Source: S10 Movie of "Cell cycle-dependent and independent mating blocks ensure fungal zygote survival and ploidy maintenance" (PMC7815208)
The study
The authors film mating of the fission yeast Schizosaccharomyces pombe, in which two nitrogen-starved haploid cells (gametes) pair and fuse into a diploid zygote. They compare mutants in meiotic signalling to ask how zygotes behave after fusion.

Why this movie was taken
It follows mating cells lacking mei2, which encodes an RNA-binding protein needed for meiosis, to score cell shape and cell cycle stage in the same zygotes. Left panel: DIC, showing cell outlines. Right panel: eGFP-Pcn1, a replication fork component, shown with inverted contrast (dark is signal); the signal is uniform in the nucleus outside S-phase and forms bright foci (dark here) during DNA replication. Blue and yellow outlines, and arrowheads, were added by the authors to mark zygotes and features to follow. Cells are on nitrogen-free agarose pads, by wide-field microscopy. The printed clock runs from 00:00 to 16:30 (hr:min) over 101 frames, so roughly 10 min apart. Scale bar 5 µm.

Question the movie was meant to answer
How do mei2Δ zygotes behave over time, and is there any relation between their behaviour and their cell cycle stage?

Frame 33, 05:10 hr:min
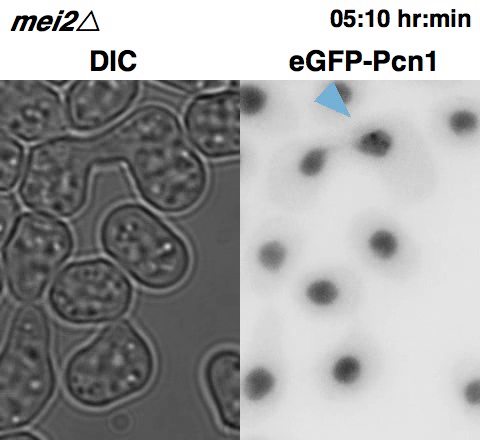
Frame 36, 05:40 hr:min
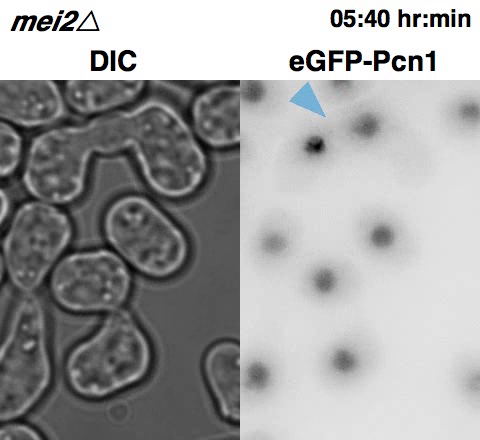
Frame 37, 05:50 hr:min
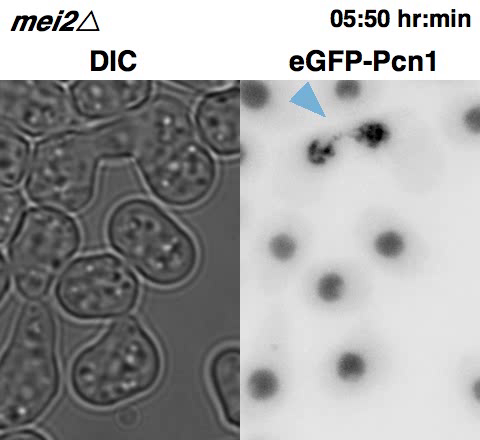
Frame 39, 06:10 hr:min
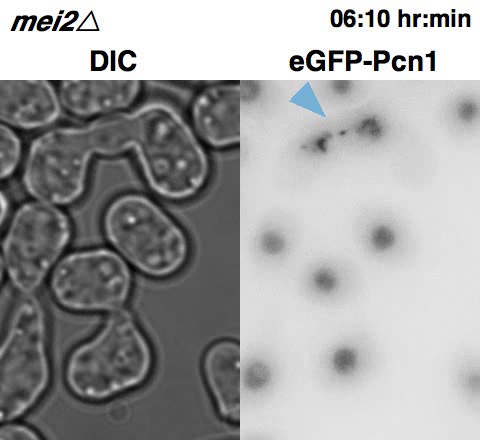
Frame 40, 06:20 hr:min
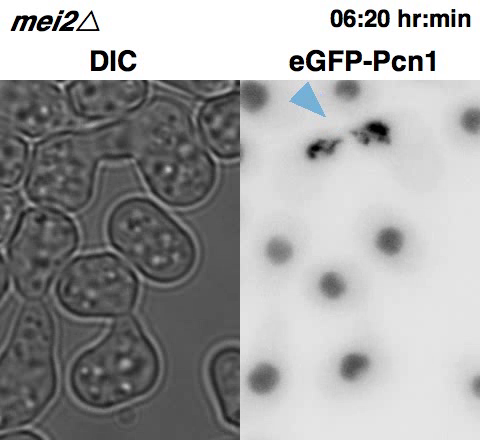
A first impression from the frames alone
Zygotes of one genotype split between two fates by replication state: S-phase then division, or mating-like projection without S-phase. Frames show the upper zygote forming Pcn1 foci from 05:10 to about 08:30, then one diffuse nucleus for about five hours, two nuclei by 14:00 and two cells by 15:30, with no projection. The lower zygote fuses by 07:20, grows a finger and never shows Pcn1 foci in the frames available. Mei2 is known to commit zygotes to meiosis. I infer that exit from G1 separately blocks mating growth when Mei2 is absent, so mating could be restrained both by the meiotic programme and by cell cycle stage. This is a correlation from two zygotes, and uniform Pcn1 alone does not prove G1.

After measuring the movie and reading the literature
Replicating zygotes divide; non-replicating zygotes try to mate
In fission yeast lacking Mei2, one newly fused cell copied its DNA and divided (1 of 1) while its neighbour showed no copying and grew a mating-like finger (1 of 1), a contrast the authors themselves outlined, captioned and counted in this paper.

I could not run the tests this inference needs (many zygotes, forced and blocked G1 exit) from the movie; they are in the paper. What follows separates the two.

Seen here: two fused pairs of one genotype take different paths. The upper zygote replicates: Pcn1 turns punctate at 05:10, reaches four to five times its baseline granularity, and is smooth by 08:10. It keeps one nucleus until about 13:50, has two at 14:00, a septum line at 15:00 and separate outlines by about 15:30, with no finger in 12 of 12 enlarged frames. The lower zygote fuses around 07:00 and extends a finger to about 13:40, with nuclei as smooth as an unmated cell's. Bright foci in the same frames rule out poor focus, although GFP fades three- to four-fold and a faint late S-phase is not strictly excluded. The first reader's 08:30 should be about 08:00.

The count from this movie is one zygote of each kind. S9 adds two fully visible replicating mei2Δ zygotes, whose shape I could not score in the crowd, and one clearly projecting zygote without clear foci. That zygote's nuclear signal rises modestly near frame 80 as the nuclei change shape, which I leave ambiguous. After inspection, no foci remain in mei3Δ or mei3Δ mei2Δ in S9. In S11 they appear only where Puc1 is forced on, in six of six tracks.

The authors drew the outlines to show this contrast. The movie legend states it, Fig 6A appears to show the same zygotes, and Fig 6B counts more than 200. G1-arrested zygotes lysed or projected; about 40% of cycling ones made shmoos, before or during S-phase but never after. The text and Fig 6B differ slightly in percentages but not in direction. Forcing Puc1 lowered refertilization from 11.64% to 3.28%; cycΔ5 zygotes, which largely fail S-phase, can project and refertilize. Mei2 represses mating even in largely G1-arrested zygotes. Thus both blocks the first reader inferred are published.

Two points speak against a strict rule. Some zygotes project before or during S-phase, and Puc1 reduces growth even in zygotes that do not start S-phase. A graded CDK effect, with some feedback from mating signalling, fits better than a switch at replication.

A possible link between nuclear fusion and replication failed: both visible S9 replicating zygotes kept two joined nuclei.

Verdict: real, correctly read, and already the paper's stated result.

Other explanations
(1) Reverse or common cause: mating signalling prolongs G1. For: both the movie and Fig 6B are correlations; pheromone causes G1 arrest (established knowledge). Against: Puc1 forced after fusion reduces mating. As the main explanation about 0.15; feedback both ways is likely.
(2) CDK activity, not S-phase, blocks mating. For: Puc1 reduces growth in zygotes that did not initiate S-phase (S5C). This refines the best explanation and is already in the paper; about even.
(3) Focus or bleaching hides foci in the lower zygote. Against: strong foci in the same frames upstairs; lower equals unmated cell. About 0.03.
(4) Crowding: the upper zygote has less free space. It could matter for these two cells, but does not explain the paper's counts. About 0.05.
(5) Incomplete karyogamy drives the split. Against: 2 of 2 fully visible S9 mei2Δ replicating zygotes keep two joined nuclei after S-phase. About 0.02.

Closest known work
PMC7815208 (the source; opened): the same observation and inference, counted and causally tested. Left as new: nothing but a per-frame trace for two zygotes. PMC6170507 (opened at passages): states mei2Δ is defective in premeiotic S-phase; differs from the replicating half reported in the source, and the passages read do not concern mating projections. PMC3673945 (opened at passages): mal3Δ zygotes begin meiosis before karyogamy is complete; related to replication in unfused nuclei, but not to mating blocks.

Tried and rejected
Focus artefact: the focus-jump frames give only small shared bumps to about 0.07. Automatic foci hits in mei3Δ (2) and mei3Δ mei2Δ (3) were inspected and all 5 are panel-edge or faint-nucleus artefacts; 1 of 6 mei2Δ hits is also an artefact. Karyogamy as driver or correlate: counts against it. Possible late replication in the S9 projecting zygote (0.116 at frame 80): coincides with nuclear lobes, no clear foci, left ambiguous. Scoring fingers in S9 replicating zygotes: not possible in the crowd.

